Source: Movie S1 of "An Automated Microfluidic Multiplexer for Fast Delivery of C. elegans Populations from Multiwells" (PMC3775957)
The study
The authors built a two-layer PDMS chip with 16 on-chip conical wells, each able to hold a different worm population. Channels from the wells join one main channel at staggered, rounded intersections. Computer-controlled pneumatic valves and two flush inlets (Main Channel Flush and Exit Flush) direct the flow. Gasket pressure on the wells drives worms towards a single outlet.

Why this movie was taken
To show the worms' size and behaviour on the chip and the working of its key areas, the main channel/well channel intersections and the Exit Flush. Live worms in M9 buffer, without anaesthetic, are run at low pressure (3 psi at the gasket and Main Channel Flush), with the wells used in a slightly different order from the established one. Strain and stage are not stated for this movie; worms prepared for loading were L4. It is a single colour camera view with no fluorescent marker, and the frames have no clock, labels or scale bar. Flow channels are about 55 µm high. Playback speed and frame interval are not stated.

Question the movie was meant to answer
How do worms move through the channel intersections and exit region as valves and flows are switched, and where do they go?

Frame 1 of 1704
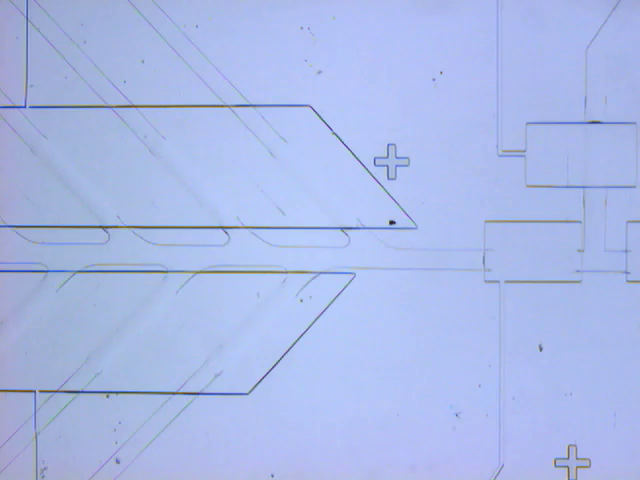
The animals under test are live *C. elegans*, probably around L4, suspended in M9. A nematode this age is a flexible cylinder, typically about 0.6 mm long and a few tens of micrometres wide, with a tough cuticle around a pressurised body. In liquid, motor neurons excite body-wall muscle on one side while inhibiting the other, producing alternating dorsoventral bends. Without anaesthetic, the worms should keep this thrashing, while the roughly 55 µm ceiling largely confines them to one plane.

Each population should leave its well through a diagonal channel and enter the main channel at a rounded, staggered junction, then be carried toward the exit. The movie asks whether flow overrides swimming, or whether worms turn back, enter neighbouring channels or linger at junctions and the exit, where stragglers could mix populations.

At present no worm is recognisable in the main channel, the junctions or the exit region; the curved lines at the junctions are channel walls. The well-channel walls fade beneath the broad valve areas on both sides, and the main-channel walls break off under the exit valve, so these valves are probably pressed shut, holding the worms upstream. One still frame cannot show whether fluid is moving, so this is the empty baseline.

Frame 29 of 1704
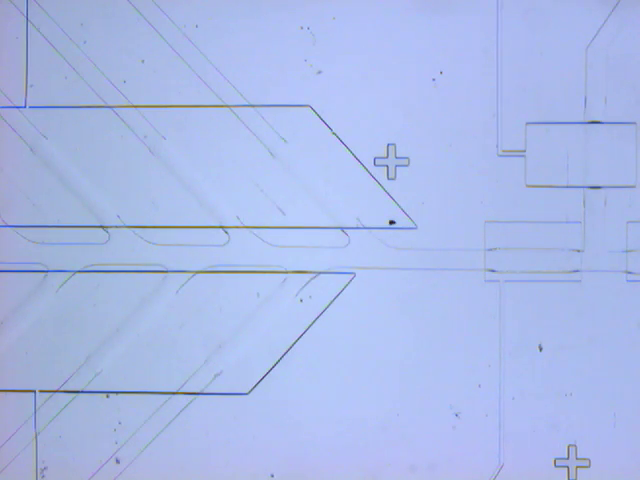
No worm has appeared yet, but the route the animals will take is opening at both ends. The main-channel walls, previously broken off beneath the exit valve, now run through it, and the outlines of this valve and of the next one downstream have faded, all within a few frames near frame 20. Both valves have probably been vented, letting their membranes spring back. This supports the earlier reading that the exit was pressed shut.

The well valve that reaches closer to the exit starts to relax at almost the same moment: its outline pales steadily, although the channel walls beneath it stay faded. Its membrane is probably coming off slowly, so the first population may soon be free to move. The opposite well valve does not change.

The valve on the Exit Flush side branch still looks closed, and a dark mark has appeared on its main-channel side as the exit valve relaxes. A similar mark on the exit valve's upstream edge has gone, so main-channel pressure probably now reaches the side branch. Flow itself cannot be seen without moving particles.

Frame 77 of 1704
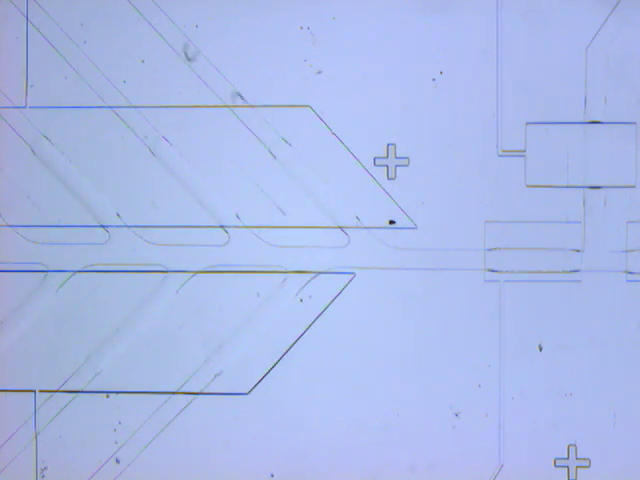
The first worms have left a well and are being swept down the exit-most channel of the bank whose valve began to relax. Two animals enter together near frame 67, lie beneath the broad valve at frame 70, one bent and the other nearly straight, and one is still at the junction at frame 73. Two more bent bodies then appear upstream of the valve, so these are successors, not the first pair moving back. The first worms cover at least one body length per frame, far too fast for swimming alone at ordinary video rates. Gasket pressure therefore probably drives their travel, with body-wall muscle mainly changing posture: muscles curl a worm, while confinement and flow can straighten it.

That valve's outline has been thinning since before the worms appeared, while the opposite valve looks unchanged. The channel walls are still faint where the animals pass, so a partly lifted membrane is apparently enough to let a slender worm through. No worm is caught in the main channel yet.

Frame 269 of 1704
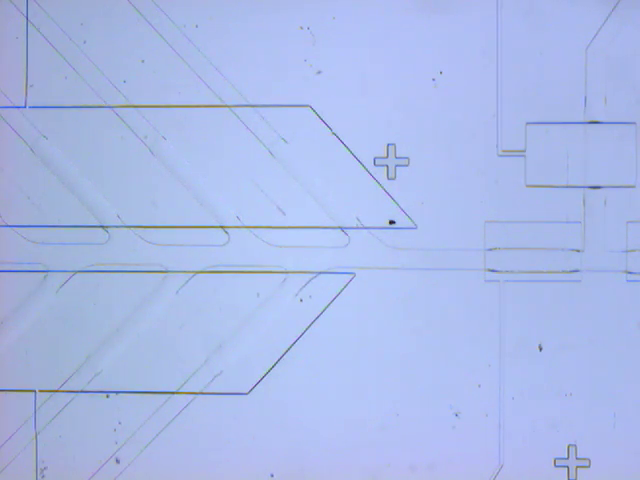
The first population streams down its well channel in a run of single worms and small groups, and the gate shuts well after the last one. Around ten more animals pass by frame 154, bent into C, S and hooked shapes that change from sample to sample. Where single worms can be followed, they move steadily toward the junction at roughly one body length per frame and none turns back. At frame 103 faint, drawn-out smears lie beneath the exit valve and beyond the mouth of the side branch, so worms probably pass straight through the exit and on downstream. Bent postures in such fast travel fit transport by flow with body-wall muscle still contracting.

The neighbouring channels open under the same valve but stay empty, so their wells are probably held by another valve or have no worms available.

The gate begins to close only near frame 230, about 75 frames after the last worm: its outline thickens abruptly and the walls beneath it fade in parallel. At the end of the interval the opposite well valve starts to pale, so control is probably passing to that bank.

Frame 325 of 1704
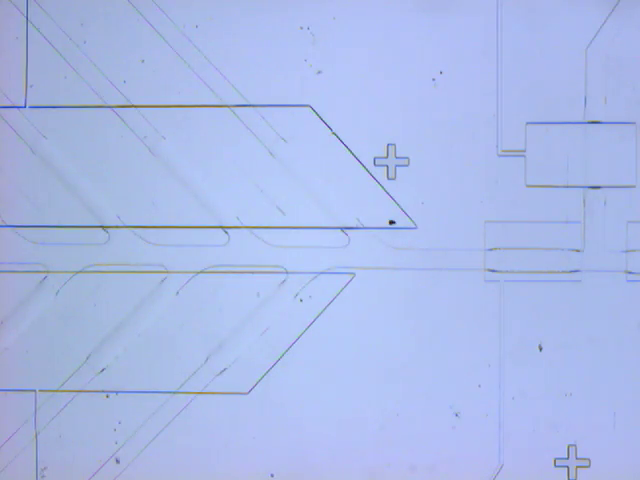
No worms are moving through this part of the chip now: the well channels, junctions, main channel and open exit all stay empty. The first population left nothing visible behind, consistent with flow carrying worms away before they can swim against it into a neighbouring channel.

The chip is handing over from one bank to the other. The valve that has just released worms finishes closing, its outline dark and the walls beneath it faded. The opposite valve's outline thins steadily through the interval, while dark marks sharpen at the main-channel ends of several parallel channels and then at their well-side ends. They stay fixed, so they are not worms; they fit a membrane lifting slowly away from all of its channels at once. The middles of the channels are still faint, so the opening is only partial.

This slow relaxation resembles that of the first valve before its worms arrived. Worms waiting out of view may be thrashing, but this interval cannot show it.

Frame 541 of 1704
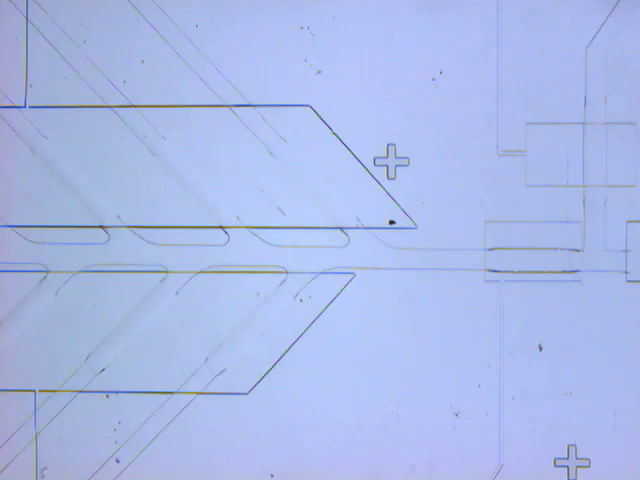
A second population crosses, from a different well on the opposite bank. From about frame 340 to frame 454 more than a dozen worms travel down that bank's exit-most channel, singly or in twos and threes, bent into C and S shapes. Smeared bodies bend out of the junction into the main channel toward the exit at frames 412 and 451, with fainter ones farther downstream between. Gasket-driven flow probably carries them, while body-wall muscle keeps bending them. No worm enters a neighbouring channel.

The gate starts to close near frame 469. A small curved body, perhaps a young worm or debris, then lies just upstream of it and drifts slowly back toward the well, unlike the animals before it. It was probably left behind as the forward flow stopped.

Near frame 494 the Exit Flush valve opens and the next valve downstream closes. The main-channel walls darken beneath the exit valve, and the walls beneath the half-closed gate sharpen again before fading by the end. Exit Flush M9 is probably raising pressure in the chip and briefly lifting that gate, which could push stragglers back toward their well, although no worm or tracer shows the direction.

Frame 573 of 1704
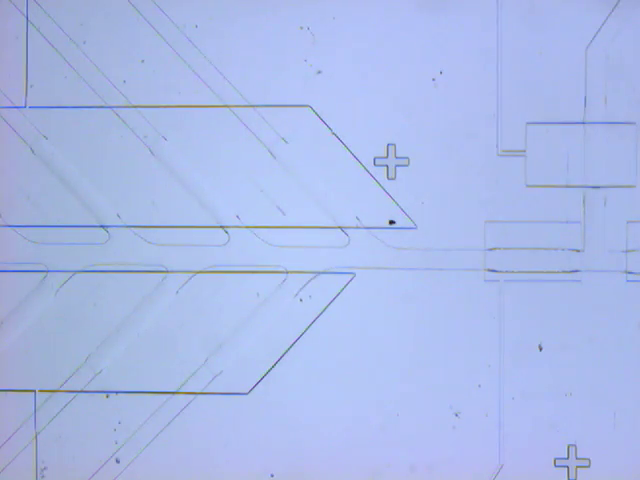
The chip ends the Exit Flush phase and prepares for another transfer; no worm crosses during this interval. Until near the end, the Exit Flush stays open and the next valve downstream stays shut. Then, near frame 572, they swap almost together: the Exit Flush valve darkens and its branch walls break off beneath it, while the downstream valve's outline fades. The main-channel walls beneath the exit valve become paler at once, probably because pressure held in the main channel is released to the outlet. Worms leaving a well next should have one way out, with the side branch isolated.

The well valve that delivered the first population begins to pale near frame 555, before the flush ends, and its well-side channel marks sharpen, while the opposite valve keeps tightening after the second transfer. Control is therefore probably passing back to the first bank. Starting this slow venting early would save time, because the membrane takes far longer to lift than the exit valves take to switch. The empty junctions and exit give no sign that the flush moved animals, though anything beyond the view would be missed.

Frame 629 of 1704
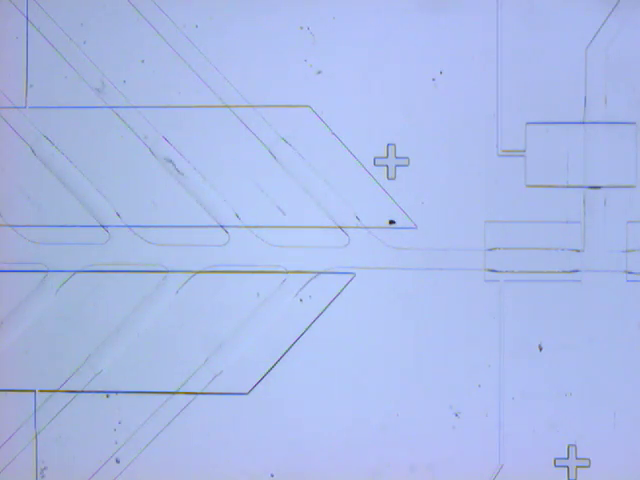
The first bank of well channels has opened again, and worms from a different well are on their way out. One body is upstream of the valve at frame 625; by the end one wavy worm lies along the next-to-last channel beneath the broad valve, with a curled one behind it, just upstream of the valve. The first arrivals thus move toward the junction, although which body is which cannot be certain. Gasket-driven M9 is probably carrying them while alternating body-wall muscle contractions keep them bent.

Before the worms appear, this channel's walls sharpen gradually until they run almost unbroken beneath the valve, and the valve's main-channel edge thins. The membrane is probably lifting off slowly, as it did before the first population, which supports reading those marks as early venting and control as passing between banks. Neighbouring channels, including the one used by the first population, clear in parallel but carry no worms, so well pressure or another upstream valve probably selects the population. The opposite bank still looks shut, and the exit settings are unchanged, leaving one likely route out.

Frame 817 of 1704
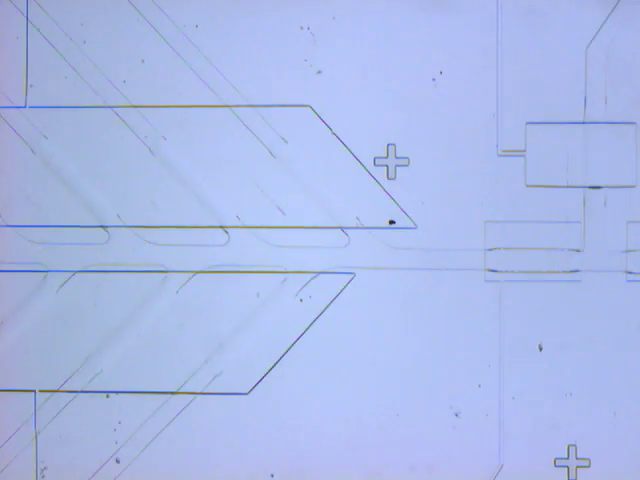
The third population passes from its well to the exit. More than a dozen worms follow one another down the next-to-last channel by frame 769, some in pairs, and most are seen closer to the junction in successive samples. A smeared body lies just past the last junction on this bank at frame 724, and fainter smears lie beyond the side-branch mouth at frame 652 and beneath the exit valve at frame 772. These are probably worms blurred by speed, placed at successive points along the way out and never in the side branch. Gasket-driven M9 seems to outpace swimming, while body-wall muscle probably keeps the worms bent.

The channel clears, and the gate begins to close near frame 786: the valve outline thickens and the walls beneath it fade in parallel across the bank, abruptly compared with the gradual opening. One more body appears well upstream at frame 781, just before closure, and is not seen at the gate afterwards; it may have stopped or drifted back out of view. No worm enters a neighbouring channel. By the last sample the opposite valve is just starting to pale, so the next population is probably being prepared.

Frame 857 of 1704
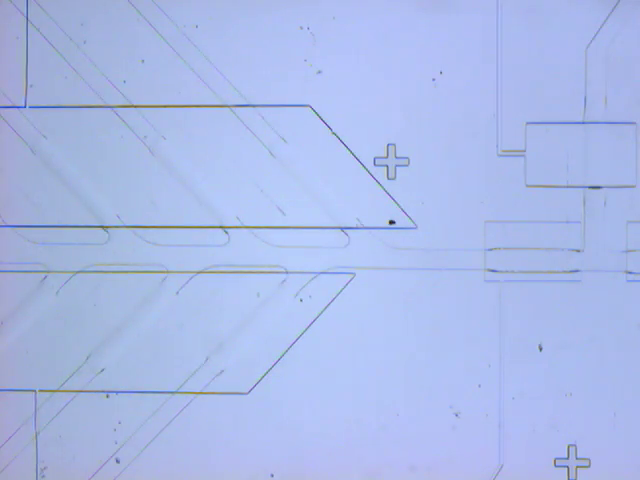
No worms are on the move: the populations are still held in or near their wells, while one bank of gates probably begins to relax for the next transfer. Beneath the valve that ends farther from the exit, the channel walls creep inward from the well side and gain dark tips, in parallel across neighbouring channels. The valve's edges thin steadily over the same period. The middle of each channel stays faded, so the membrane is probably still low there, although the first population showed that worms can pass before the walls become sharp.

This gradual onset resembles the slow opening of the same valve before the second population appeared, and fits slow venting better than an abrupt switch. Rising M9 pressure on the well side, pushing against a closed membrane, could produce similar marks but would not by itself explain the thinning outline. The opposite bank finishes closing, while the open exit and the shut Exit Flush look unchanged. With no worm in the main channel or junctions, nothing visible from the last transfer remains to mix with the next population.

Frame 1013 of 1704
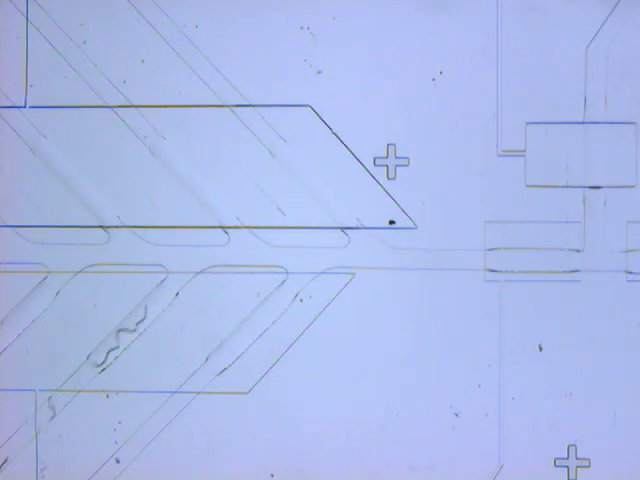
The slow gate opening has released a fourth population, now in the next-to-last channel on the bank that was relaxing. The channel walls sharpen beneath the thinning valve edge before and as worms pass, which favours venting over well pressure against a closed membrane.

From frame 889 worms come repeatedly, singly, in pairs and finally as a train of probably three animals end to end, with others behind. Followed over successive samples they advance, often by nearly a body length per frame, so they are successive arrivals carried by gasket-driven M9, not animals swimming back. The clustering may reflect worms that settled together in the conical well.

Smeared bodies also lie in the main channel just past this junction at frames 904, 940 and 1003, nearer the exit at 931 and 982, and beneath the exit valve at 1003. Together they trace the turn toward the exit.

Their C, S and wavy shapes fit active body-wall muscle, and there is room to bend despite the low ceiling. Parallel channels have opened but carry no worms, so well pressure or an upstream valve probably still selects the population. The exit settings are unchanged.

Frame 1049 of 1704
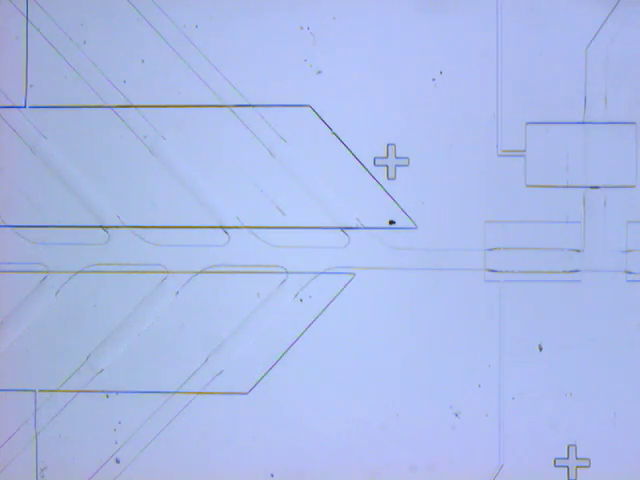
The last visible worms of the fourth population leave their channel, and for a moment one animal is no longer swept along. The end-to-end train breaks up: one smeared body rounds the downstream side of the junction into the main channel at frame 1015, while fainter smears lie before and beyond the exit valve, and others follow. This shows worms turning toward the exit, probably carried by gasket-driven M9.

From about frame 1021 to 1030 a single worm then hovers just short of the junction. It changes from gently bent to hooked, then S-shaped, then bent again, while its position shifts by less than half a body length, slightly back toward the well and then forward. Its shape changes while its transport has almost stopped, which is the best evidence here for active body-wall muscle. The flow probably weakened first, as pressure was taken off the well.

The valve edge begins to thicken near frame 1026, while this worm is still beneath the gate. It moves on to the junction mouth by frame 1033 and is gone by the next sample, so it probably just escaped the closing membrane. The walls then fade in parallel across the bank, with no worm visibly trapped and none in a neighbouring channel.

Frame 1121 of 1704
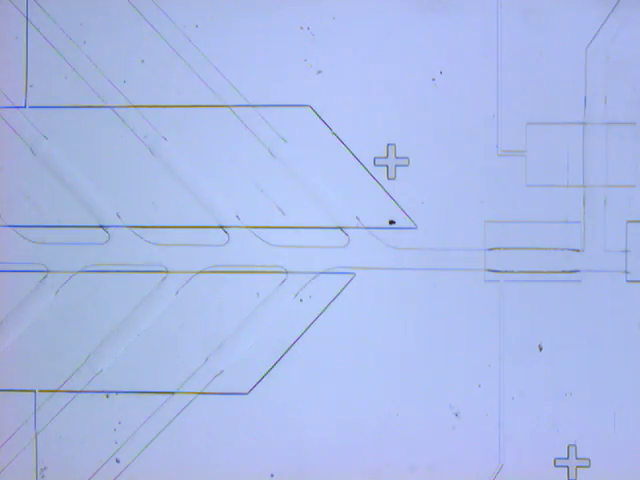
The chip has moved from transfer to flushing. No worm appears in the junctions, main channel or exit, so the last group has left nothing visible behind. Near frame 1050, while the well gate is still seating, the Exit Flush valve's outline fades and its branch walls run through unbroken, as the next valve downstream darkens across the main-channel walls. The exit valve between them stays open. This repeats the switch after the second population, about 555 frames earlier, as expected for a timed programme.

The main-channel walls beneath the exit valve darken, and beneath the gate that has just released worms the walls sharpen in parallel, becoming as clear as when the gate was open. They fade again from about frame 1080, when the exit-valve walls darken a step further. Exit Flush M9 is probably pressurising the closed-off main channel and lifting the half-seated gate until it seals. That would push stragglers back toward their well; a companion movie of the same chip captions a matching step "flush-back". The direction is not visible here, because nothing moves with the fluid.

Near frame 1110 the opposite well valve starts to pale, so the next transfer is already being prepared.

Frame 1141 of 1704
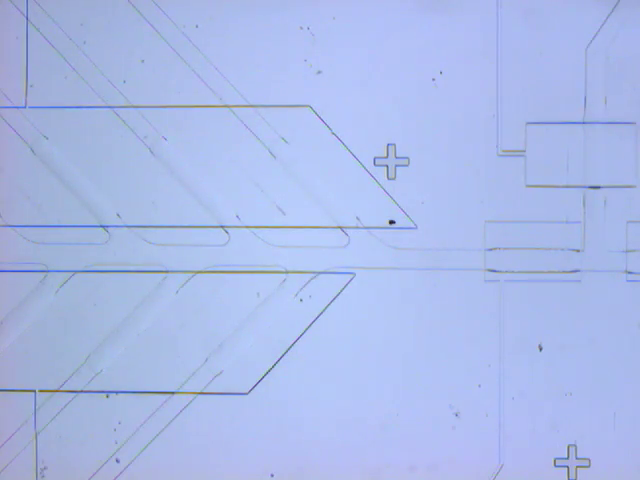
The chip has ended its second visible flushing phase and reset the exit, with no worm in the junctions, main channel or exit. Near frame 1128 the Exit Flush valve darkens and the branch walls break off beneath it, while the next valve downstream fades; the exit valve stays open. Worms released next should again have one likely route, from the main channel to the outlet, with the side branch isolated. The swap is quick, and a dark mark then settles at the main-channel edge of the Exit Flush valve, where liquid probably presses on the newly closed membrane.

As the exits swap, the main-channel walls beneath the exit valve pale sharply, as after the previous flush, so reopening the outlet probably relieved pressure in the main channel. The well valve that reaches closer to the exit also pales, partly for this reason and partly because it was already relaxing slowly; the opposite valve keeps tightening. The channels' middles stay faded and no worms pass, so the populations are probably still upstream, where any thrashing is out of view.

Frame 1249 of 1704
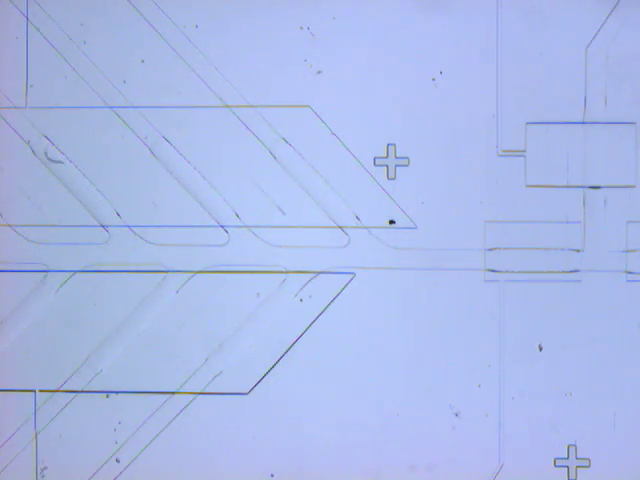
A fifth transfer has begun: worms from probably a different well move down a channel not used before, the third from the exit on the bank reaching closer to the exit. A wavy worm reaches the valve's well side at frame 1177 as the channel walls sharpen, and is near the junction six frames later. A pair follows, and near the junction the trailing worm closes on the leader, moving about twice as far in three frames. A second pair enters near frame 1204; its trailing worm slows near the junction to about a quarter of a body length per frame. Flow strength, wall contact and body-wall muscle could all alter speed this way.

Transport here is about two-thirds of a body length per frame, roughly half the pace of the first and third populations. Dark specks far smaller than the worms travel down the same channel at about the same pace. They cannot swim like an older worm, so they act as natural tracers: the animals are moving with the fluid. A faint smear beneath the exit valve at frame 1222 probably marks a worm leaving.

A curled worm then arrives beneath the valve near its well side. Parallel channels open but stay empty, again implying upstream selection of the well. The exit settings are unchanged.

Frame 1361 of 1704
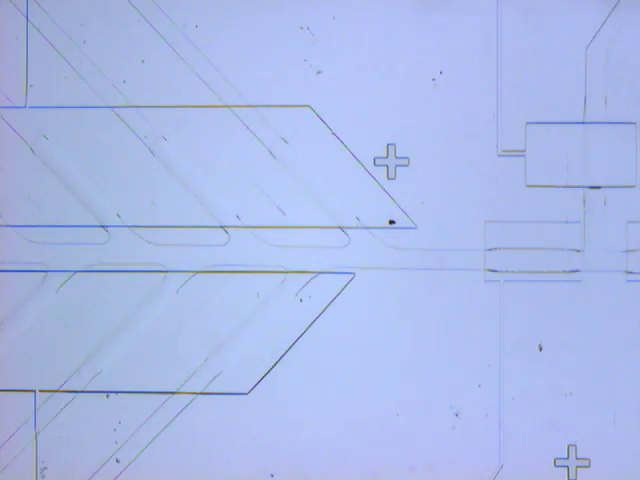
The fifth transfer finishes: more worms leave through the same well channel, and the gate shuts only after it has cleared. The curled worm advances by about two body lengths in three frames, straightens partly near the junction and is gone by frame 1255, when a smear lies beneath the exit valve. Near frame 1285 a train of three or four worms enters end to end, then spreads into separate S and C shapes as its members move on. At frame 1291 a smeared body lies in the main channel just short of the exit, consistent with the leader having turned out of the junction. A last C-shaped worm follows by frame 1312. Gasket-driven M9 carries them as body-wall muscle keeps bending them.

Short dark specks, far smaller than these worms, also keep coming, including after the last worm. They advance at about 19 units for each 19 to 21 covered by a worm in the same stretch, so both are riding the flow. They may be debris or eggs; they look too short for hatched larvae beside L4-sized worms.

The gate begins to close near frame 1341: the walls fade in parallel and the valve edge thickens, an abrupt closure. The exit settings have not changed, and no worm remains visible.

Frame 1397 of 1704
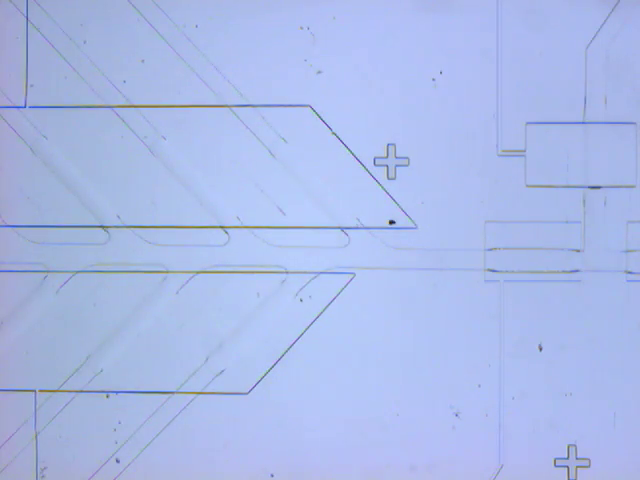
No worm is travelling at present: the well channels, junctions, main channel and exit all stay empty, so the fifth group has left no visible straggler in this region. The chip is between transfers, and the gate that has just released worms finishes closing.

The bank opposite begins to change in the second half of the interval. Its valve's edges thin, its junction walls become more distinct and its well-side wall marks lengthen slightly. The valve is probably starting to vent, as it did before the second and fourth populations, but the channels' middles remain faded, so the opening is only partial.

The Exit Flush stays shut and the main exit route open. The same was true after the first and third groups, which also came from the bank that has just closed. Flushing has so far followed only the groups from the opposite bank, so the programme probably runs one well on each bank before it flushes.

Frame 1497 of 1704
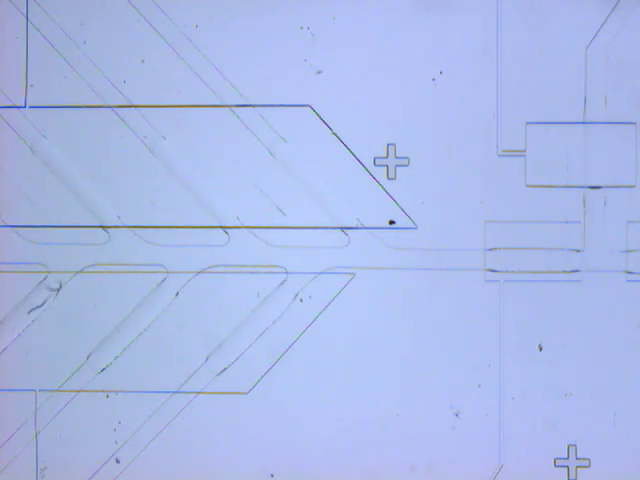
A sixth transfer has begun: worms, probably from a different well, are passing along the third channel from the exit, on the bank that began to relax last time. The first is at the junction by frame 1444, two more bent animals lie in the channel at frame 1456, and others follow before the pair seen at the end, one strongly hooked close to the junction with a wavy worm just behind it. Their shapes fit continued body-wall muscle contraction. Smears lie in the main channel nearer the exit at frame 1447 and beyond the exit valve at frame 1492, so the early arrivals are probably already leaving, carried by gasket-driven M9.

The gate opens gradually: its outline thins and the walls beneath it sharpen over about a hundred frames. The first worms pass while the walls are still faint, so a partly lifted membrane is again enough for them.

The neighbouring channels open too but carry no worms, again implying upstream selection. The opposite bank remains shut and the exit settings are unchanged, so no Exit Flush phase separates these two populations.

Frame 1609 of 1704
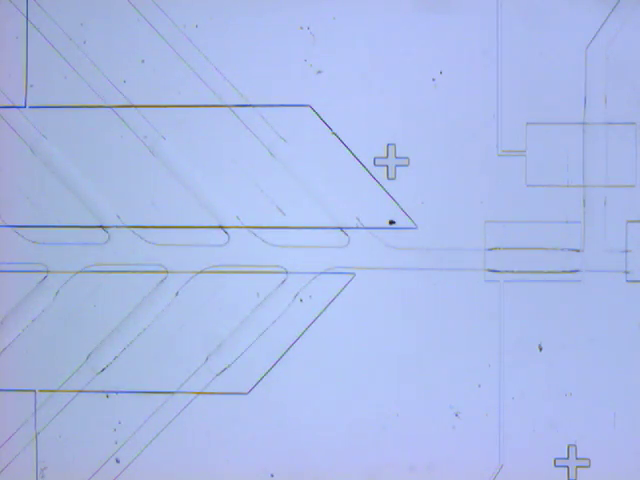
The sixth transfer finishes: the pair at the junction leaves at once, and about ten more worms follow singly or in twos until frame 1573. They pass in bent, S-shaped and nearly straight postures. At frame 1549 a smeared body lies in the main channel one junction downstream, and fainter ones lie nearer the exit at frames 1531, 1555 and 1567. This fits successive worms turning toward the exit, carried by gasket-driven M9 while body-wall muscle keeps bending them.

Only after the channel clears does the gate start to close, near frame 1580, and the chip then enters its third visible flushing phase near frame 1604, again about 555 frames after the last one. The Exit Flush valve fades and the next valve downstream darkens. The walls beneath the well gate become distinct again although its outline has thickened, so flush pressure is probably holding off a membrane that is not fully seated. Darker marks at the opposite bank's junctions support a pressure rise.

No straggler is visible, and flush direction remains unseen. Flushing has followed the second, fourth and sixth groups, each time after both banks had delivered once.

